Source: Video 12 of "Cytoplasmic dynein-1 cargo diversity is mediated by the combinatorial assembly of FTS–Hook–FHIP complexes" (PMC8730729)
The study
The authors ask how a single motor, cytoplasmic dynein-1, can carry many different cargos in human cells. They examine the FHIP proteins, components of FTS–Hook–FHIP adaptor complexes, which link dynein to cargo, using proteomics, single-molecule assays and live imaging.

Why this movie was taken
It compares live human U2OS cells with and without FHIP2A. All express EGFP-Rab1A (wild type), shown in greyscale; Rab1A is a small GTPase that acts in ER-to-Golgi trafficking. Three panels, labelled in the frames: left, Cas9 control cells expressing cytoplasmic TagRFP-T; middle, FHIP2A knockout (KO) cells expressing cytoplasmic TagRFP-T; right, FHIP2A KO cells in which FHIP2A has been put back as FHIP2A-TagRFP-T-V5. The TagRFP-T channels are not shown. Spinning-disk confocal, single plane, one image every 0.5 s; the printed clock runs from 0.0 to 60.0 sec. Scale bar 5 µm.

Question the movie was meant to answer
Does the presence or absence of FHIP2A make any difference to the shape, number or movement of EGFP-Rab1A-labelled structures?

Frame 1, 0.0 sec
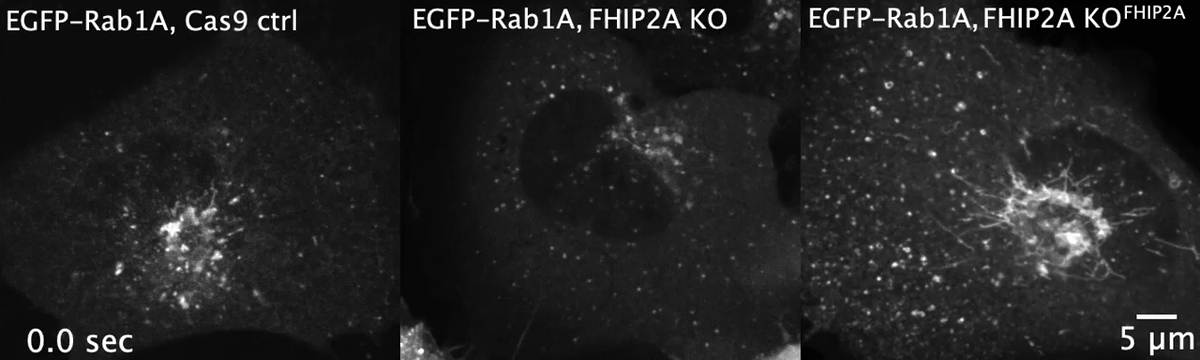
Rab1A, in its GTP-bound state, sits on membranes travelling between ER and Golgi, recruiting tethers and other effectors; EGFP-Rab1A therefore marks the Golgi, ER–Golgi intermediates and the tubules that link them, over a cytosolic pool. In most animal cells, dynein walks these carriers toward microtubule minus ends near the nucleus, which keeps the Golgi gathered there, while kinesins pull the other way. FHIP2A is a candidate link between Rab1A membranes and dynein through FTS and a Hook protein, so the test is whether removing it changes the tubules or their motion.

At the start, the control cell holds a compact juxtanuclear Rab1A cluster with short tubules at its edge and small puncta farther out. The knockout cell still gathers Rab1A membranes beside the nucleus, so some central positioning survives without FHIP2A, but they are a dim, loose group of puncta with almost no tubules. The cell given FHIP2A back has a bright ring-like Golgi sending out long, thin, sometimes branched tubules, plus many peripheral vesicles. This exceeds the control, perhaps because FHIP2A is overexpressed, though EGFP-Rab1A level and focal plane may also differ between these single cells. Motility cannot be judged from one frame.

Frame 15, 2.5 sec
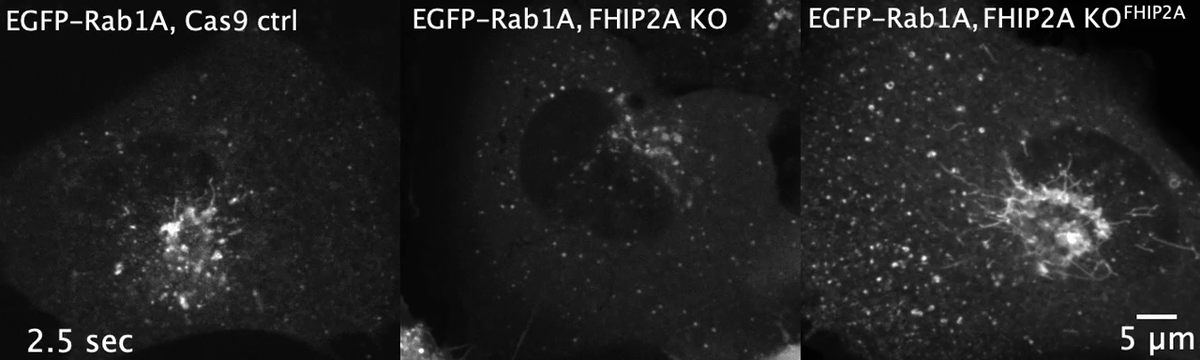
Rab1A membranes are remodelling at their thin extremities while the Golgi body stays put. In the cell given FHIP2A back, the Golgi ring barely changes over 2.5 s, but the fine tubules around it bend and shift. One long tubule on the side away from the nucleus curves and fades, through retraction or leaving the focal plane. Farther out, a short tubule with no visible link to the Golgi goes from a hook to a wavy line. Such bending within seconds probably reflects motors pulling on flexible membrane along microtubules, though these frames cannot separate dynein from kinesin or passive cytoplasmic motion. Several branched tubules and a loop beside the Golgi persist, so they are not fleeting carriers.

The control's juxtanuclear cluster makes only small adjustments at its edge. In the knockout, most central puncta hold their places and no long tubule emerges. This is consistent with FHIP2A promoting tubules, but the interval is too short to say that motility is lost.

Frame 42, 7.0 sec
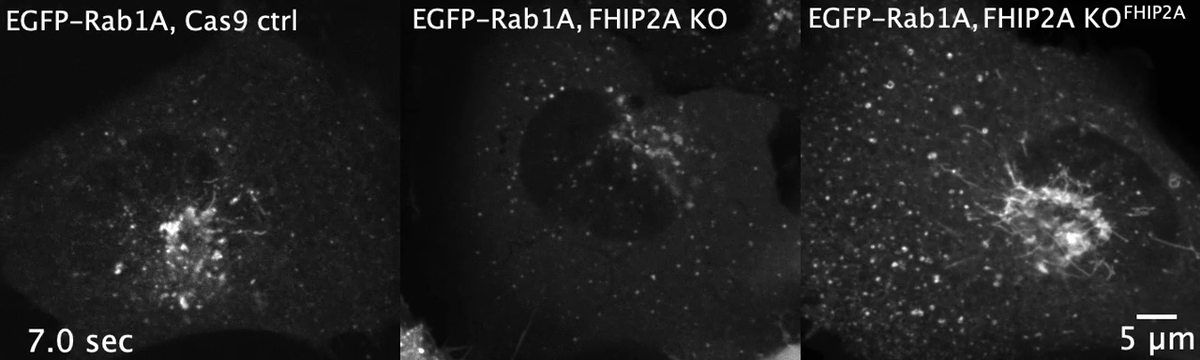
Rab1A tubules travel as units as well as bending. In the cell given FHIP2A back, the free peripheral tubule slides lengthwise toward the nucleus by roughly 2 µm within about 2 s, then stops by 4 s with its leading end at a nearly stationary, round vesicle, where it still lies at 7 s. Inward motion then arrest fits dynein transport ending in tethering, perhaps by a Rab1A effector, but chance overlap is possible. A long tubule on the Golgi's side away from the nucleus loses its link to the Golgi between about 4.5 and 6 s. The separate strand stays where it was and dims, as fission or thinning of its neck would leave it; nothing shows it being pulled outward.

The control cell extends fine tubules from its Golgi edge by 7 s, and a separate 3–4 µm tubule appears beyond the Golgi at 4 s and slides to puncta at its flank, so native FHIP2A levels permit both. The knockout's central puncta mostly stay in place, but one stretches as it travels about 3 µm out over the nucleus by 5.5 s, then rounds up. Motors probably still act on Rab1A membrane without FHIP2A; what this cell lacks so far is long tubules.

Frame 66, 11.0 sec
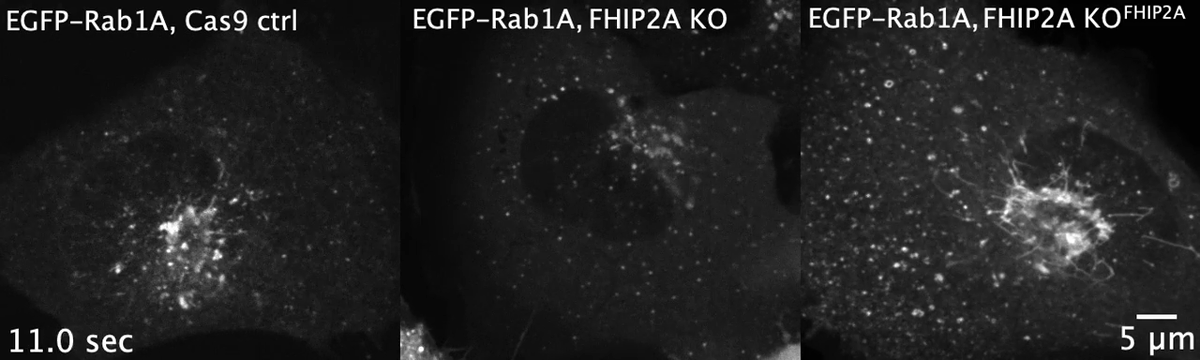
Rab1A membrane is now being drawn out into longer tubules. In the cell given FHIP2A back, the tubule parked at the round vesicle comes away from it at about 7.5 s while the vesicle stays, so that contact was transient. Nearer the Golgi, a second, ring-like vesicle already carries a thin arm reaching the Golgi edge. From about 8 s membrane on its other side sweeps out into an arc several micrometres long, while the inner arm turns slack and wavy. The vesicle barely moves, so it probably acts as an anchor, with the outer membrane now pulled harder than the inner arm. In other cells GFP-Rab1 tubules also protrude from nearly stationary pre-Golgi vacuoles and move both ways along microtubules [PMC6182704]. Another tubule appears at the nuclear edge by 7.5–8 s and folds into a hook by 9 s. Over the nucleus on the Golgi's far side, an isolated looped tubule throws an arm inward from 8 s that meets the Golgi edge at about 10 s, as dynein pulling would produce.

The control's edge tubules shorten into puncta, so its extensions are transient. The knockout's central puncta remain largely in place, though one at its margin moves about 2.5 µm away from the cluster between 6.5 and 10 s.

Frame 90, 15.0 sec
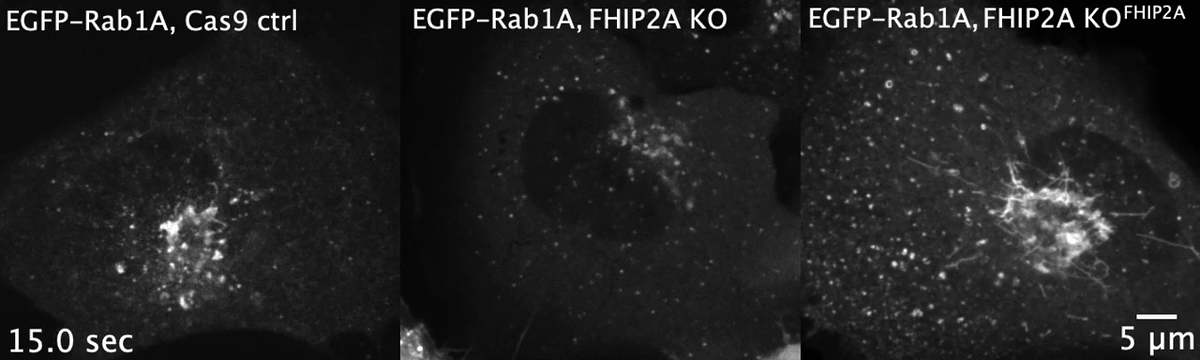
Rab1A tubules in the cell given FHIP2A back are straightening and lengthening, as membrane under tension would. The peripheral tubule at the ring-like vesicle loses its wide outer arc by about 13 s. By 15 s thin membrane runs nearly straight on both sides of the vesicle, one arm toward the Golgi and one away. The vesicle stays almost in place, which again suggests an anchor, with motors probably pulling in opposite directions. Whether the Golgi-side arm joins the Golgi is unresolved. Another peripheral tubule grows from roughly 3 to 4.5 µm, while a short neighbour vanishes after about 13 s, leaving puncta nearby at 15 s; fission or leaving the focal plane could explain this.

At the nuclear edge the hooked tubule shortens from about 13 s and is faint by 15 s. Over the nucleus, a fine tubule grows out of one Golgi process from 11 s and by 13.5 s bridges it to a branched neighbour, so the Golgi's own extensions also make links. The loop beside the Golgi becomes rounder.

The control changes mainly at its cluster edge, and the knockout's central puncta largely hold their places, with no comparable tubule growth.

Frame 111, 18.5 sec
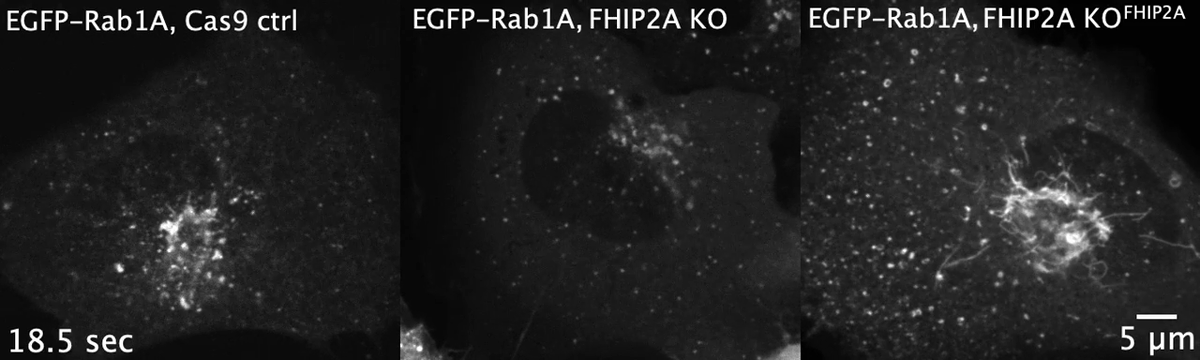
Rab1A tubules in the cell given FHIP2A back are losing tension in some places while others keep being pulled. The outer arm of the tubule at the ring-like vesicle shortens from about 16.5 s and is gone by 18.5 s, while the inner arm pulls clear of the Golgi edge and bends at its tip. The vesicle barely moves. An outward motor probably let go, although thinning or leaving focus could also remove the arm.

Over the nucleus, the fine tubule bridging two Golgi processes gives way at about 17 s and curls back toward one of them, as membrane would on detachment or fission. Meanwhile, another peripheral tubule grows toward the Golgi to roughly 6–7 µm, and a second arm beside it makes a fork that meets a bright punctum at its outer end. This is consistent with dynein pulling, though kinesin is not excluded.

The control's cluster changes little. The knockout's central puncta still largely stay put without comparable tubule remodelling, but one leaves the cluster between about 15 and 18 s and travels roughly 2.6 µm over the nucleus, so directed movement survives without FHIP2A.

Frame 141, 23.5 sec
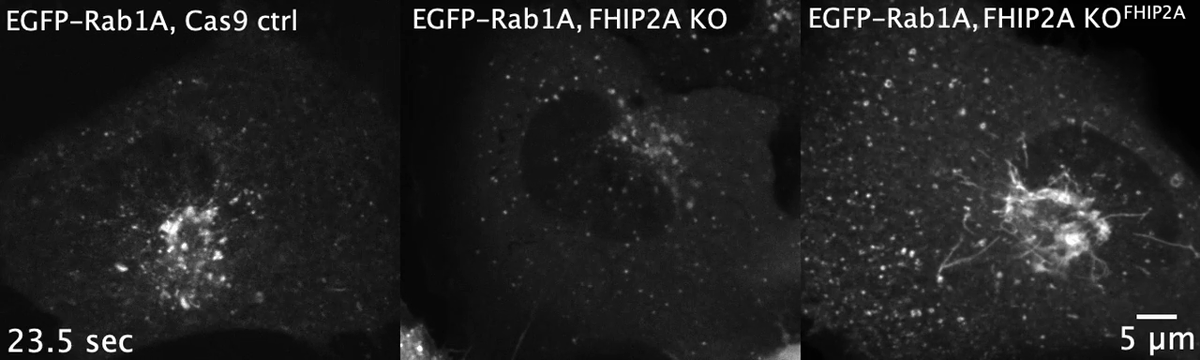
Rab1A membranes in the cell given FHIP2A back keep switching between being pulled taut and going slack. The forked peripheral tubule extends one arm toward the Golgi by roughly 3.5 µm between 19 and 21.5 s. This arm straightens as its tip meets the Golgi edge, then draws back slightly by 23.5 s. The bright punctum at its outer end barely moves, so it probably serves as an anchor while dynein pulls the arm inward. The contact is brief, and nothing shows fusion or cargo transfer.

The inner arm of the tubule at the ring-like vesicle loses tension, curling into a small loop at 21 s and shortening, as free membrane would after motor release, then runs out again as a wavy strand by 23.5 s. Nearer the Golgi, a pair of puncta puts out a short, wavy tubule by 22.5 s, so small carriers can also tubulate.

The control gains a tubule 2–3 µm long about 20 µm from its Golgi from 22.5 s. In the knockout, one punctum moves about 2.7 µm to the cluster margin between 20 and 23 s, while most stay in place and none extends a comparable tubule. FHIP2A therefore goes with tubule formation here more clearly than with movement, and overexpression may exaggerate it.

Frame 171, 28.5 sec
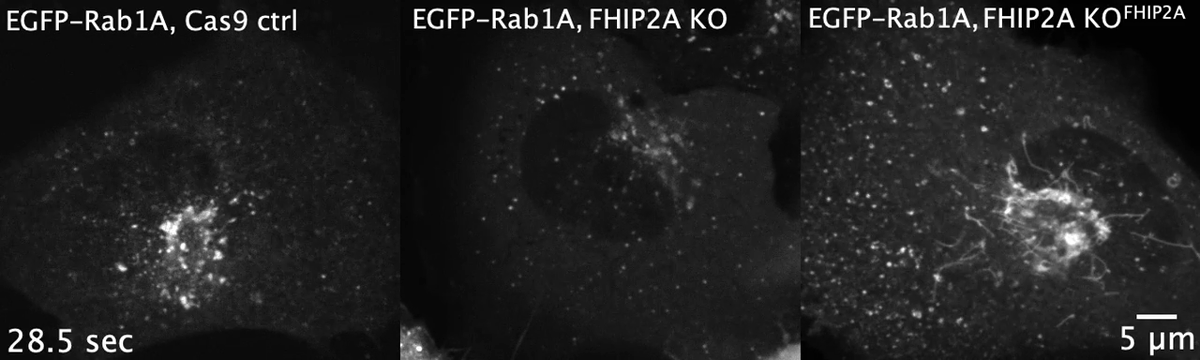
Rab1A membranes in the cell given FHIP2A back keep making new tubules from anchored sites, most of them growing toward the Golgi. The pair of puncta that had just tubulated first bends its tubule into a hook. From about 25 s it throws a process toward the Golgi, and by 26.5–27.5 s this appears to meet a fine tubule reaching out from the Golgi edge. By 28.5 s the link is gone and a straight, free process several micrometres long remains, so the contact looks transient, with no evidence of fusion. Over the nucleus, another tubule keeps its outer end fixed while its inner end lengthens from roughly 3 to 6 µm. Dynein probably pulls these inner ends, though motor identity remains inferred.

The forked tubule retreats from the Golgi while a thin process emerges on its punctum's outer side, so pulling is again bidirectional. Fine branches at the nuclear edge sprout by 25–26 s, then collapse.

The control's cluster changes little, although its far peripheral tubule persists to about 27 s, and the knockout's central puncta form no comparable tubule.

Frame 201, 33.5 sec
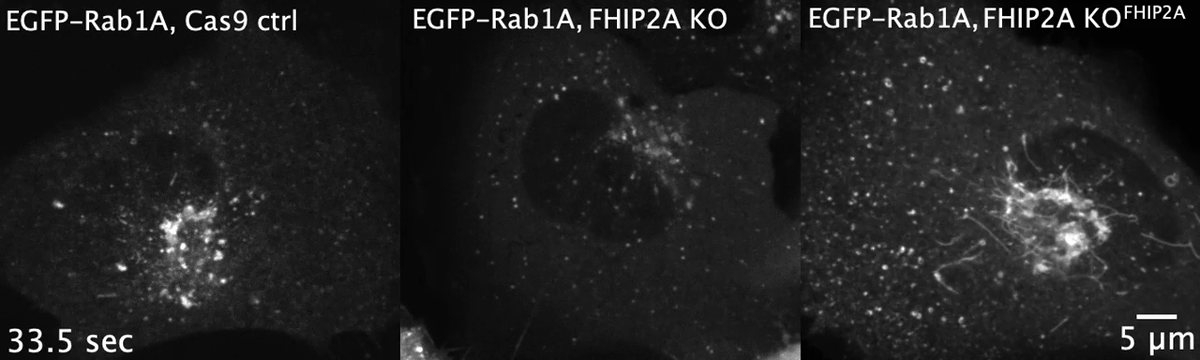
Rab1A carriers in the cell given FHIP2A back are moving inward as whole vesicles as well as by tubule growth. The round vesicle where a tubule had parked early on, nearly motionless until 28 s, now travels toward a looped Golgi process, covering nearly 4 µm by 33 s (about 0.75 µm/s), and stops short of touching it. That speed and direction fit dynein, although the motor is not labelled; a vesicle that looked anchored can thus be released.

The tubule anchored at the paired puncta grows from roughly 4 to 8 µm, mostly by 31.5 s, then holds its length. It stays straight while the puncta barely move, as expected if motors pull only its inner end. The process over the nucleus on the Golgi's opposite side folds back at its tip into a narrow loop, probably after losing its pulling motor.

The control's Golgi puts out a 2–3 µm tubule toward the nucleus at 31.5 s, which by 33.5 s is a separate carrier lying over it. Another short tubule appears at the cluster's opposite side, and a bright peripheral punctum appears, perhaps by entering focus. The knockout's central puncta largely hold position, without comparable tubules.

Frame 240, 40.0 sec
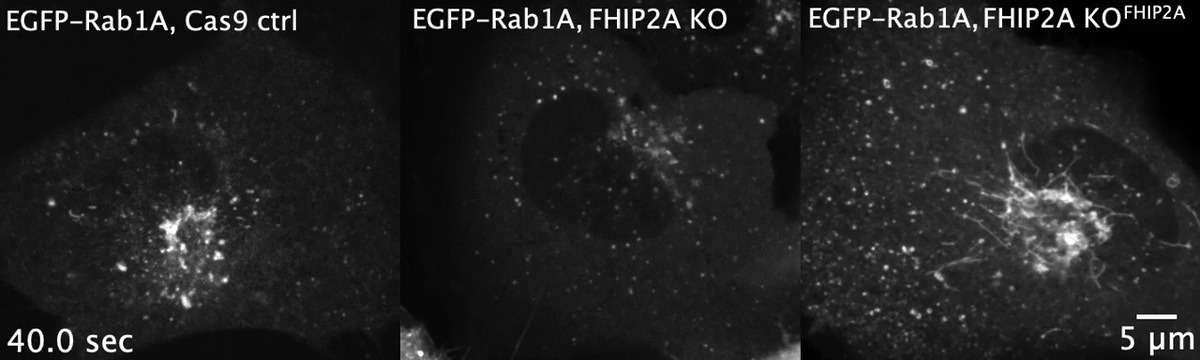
The Golgi in the cell given FHIP2A back is now extending several processes outward, and the control is sending out whole tubules, so traffic is not simply inward. In the add-back cell, the looped process facing the recently arrived vesicle narrows and straightens from about 37.5 s, and by 40 s its tip reaches the vesicle, which has barely moved. Kinesin pulling the tip or tension through a tether could explain this; fusion is not shown. Fine processes lengthen on the side away from the nucleus, while a branched one spreads across the nucleus from 36.5 s.

The forked peripheral tubule's arm separates from its bright base by 36.5 s, straightens, and appears joined again by 40 s, so loss of focus or thinning is as likely as fission. The paired-puncta tubule keeps its anchor while its inner end bends near the Golgi.

In the control, the tubule that left the Golgi keeps its 2–3 µm length as it runs straight across the nucleus, about 6.5 µm at 1.2 µm/s by 39 s; steady travel away from the Golgi fits kinesin. A second tubule far from the Golgi slides along the periphery from about 36 s. Native FHIP2A thus accompanies longer journeys than any single add-back tubule has made so far. The knockout's central puncta largely hold position, without comparable tubules.

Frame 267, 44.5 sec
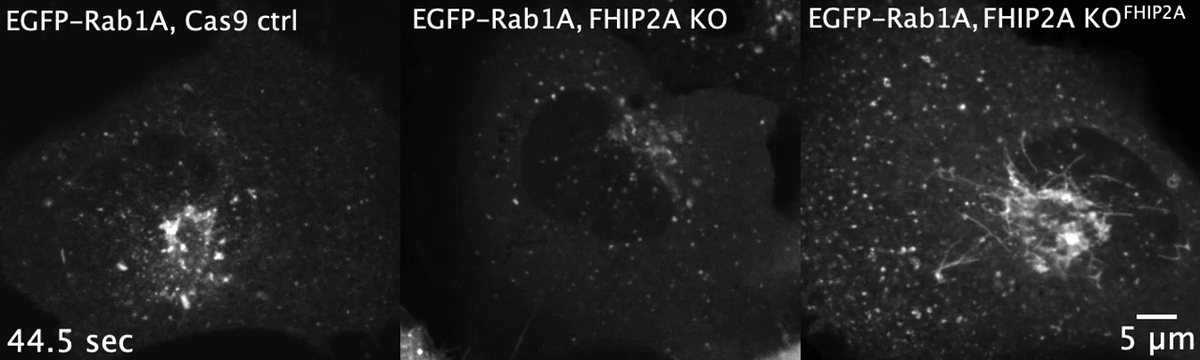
Rab1A membranes in the cell given FHIP2A back are branching from anchored sites, and some are making new contacts. The forked peripheral tubule keeps its bright base in place while a second arm rises from that base by about 42 s, making a V with the older arm. By 44.5 s the older arm itself splits partway along, and its new branch runs to a small vesicle. Motors pulling along several microtubules from one anchor would produce this, and the vesicle may be a tethering partner, though overlap is possible.

At the ring-like vesicle, the outer membrane coils into a small loop by 44.5 s while a thin inner arm still runs toward the Golgi, as if outward tension had been lost. The paired-puncta tubule stays straight and anchored. The vesicle met by the Golgi process dims in place, through fusion, flattening into the tubule or loss of focus.

The control's peripheral tubule keeps sliding along the cell's outer region, covering about 5 µm since 40 s at roughly 1.2 µm/s without reaching the Golgi; such lateral travel leaves its motor undecided. The knockout's central puncta again hold position without comparable tubules.

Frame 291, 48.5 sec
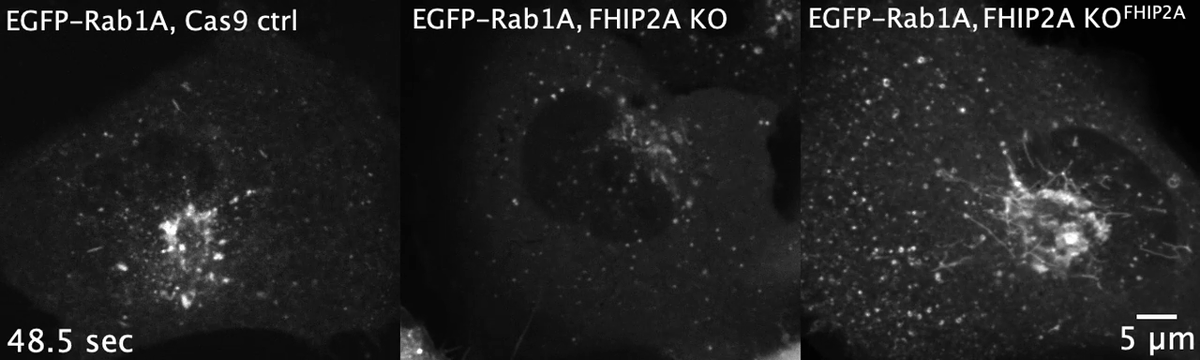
Rab1A tubules in the cell given FHIP2A back are coming off their anchors and shortening, while single tubules head inward in the other two cells. The forked peripheral tubule's link to its bright base weakens from about 46.5 s, and by 48.5 s the base is a dimmer, separate body. The branch that had reached the small vesicle breaks, leaving a stub at the vesicle. This fits fission or release of taut membrane, although these tubules have seemed to detach and rejoin before.

The long Golgi process at the nuclear edge thins and carries a bead at its tip from about 45.5 s. The vesicle just beyond it brightens again in almost the same place, so its earlier dimming was probably a focus change, not fusion. The ring-like vesicle's outer loop also unravels, whereas the paired-puncta tubule stays anchored.

The control's peripheral tubule curls at about 46.5 s, turns and heads for the Golgi. In the knockout, a tubule roughly 2 µm long appears over the nucleus at 46.5 s and slides about 3 µm toward the cluster by 48.5 s, near 1.4 µm/s. That fits dynein and shows that Rab1A tubules can form and move inward without FHIP2A, though most central puncta still hold position.

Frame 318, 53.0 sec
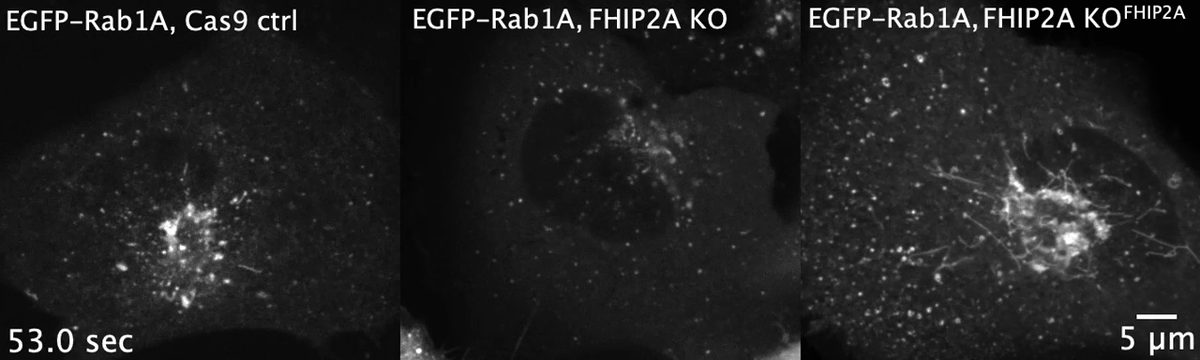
Rab1A tubules in the cell given FHIP2A back are regrowing from anchors where they had slackened. The ring-like vesicle's inner membrane is a short stub at 49 s, then straightens and lengthens toward the Golgi from 50 s; by 53 s it is a fine strand several micrometres long, near the Golgi edge. The vesicle stays almost still, so the anchor outlasts each loss of tension and probably allows dynein to re-engage the free end. A thinner strand also reappears on its outer side.

The forked tubule regains its second arm from about 50.5 s and again forms an angled, branched figure, so the separation at 48.5 s was probably thinning or loss of focus, not lasting fission. The beaded Golgi process at the nuclear edge thins at its neck, then shortens into a thick stump as its tip dims; no released carrier is seen. The paired-puncta tubule stays taut.

In the control, the peripheral tubule closes on the Golgi at about 1.6 µm/s, and another runs about 8 µm back across the nucleus toward the Golgi at about 1.8 µm/s, close to the path the outward tubule took. Both fit dynein and show opposite directions along one route, with native FHIP2A. Most knockout puncta hold position.

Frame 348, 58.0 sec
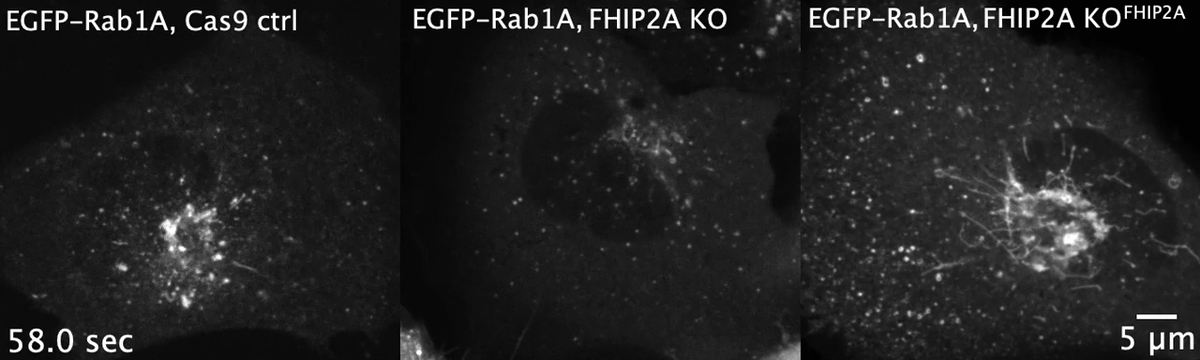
The Golgi in the cell given FHIP2A back is sending tubules out on several sides at once, so outgrowth now accompanies the inward pulling. Facing the ring-like vesicle, whose inner strand stays taut, the Golgi extends fine processes from about 55.5 s that run roughly alongside that strand by 58 s, perhaps along the same microtubule bundle. At the nuclear edge, a punctum over the nucleus elongates by 57 s, and by 58 s a thin process seems to join it to the branched Golgi membrane, a contact without proof of fusion. On the side away from the nucleus, a tubule lengthens and bows into an arc, while a separate straight tubule appears beyond it. Kinesin probably drives outward growth, so FHIP2A may affect how readily tubules form or persist, not only inward motion.

The forked tubule is reduced to mainly one arm, whereas the paired-puncta tubule stays anchored. The control's tubule beside its Golgi lengthens modestly; the knockout's central puncta largely hold position, without comparable tubules.

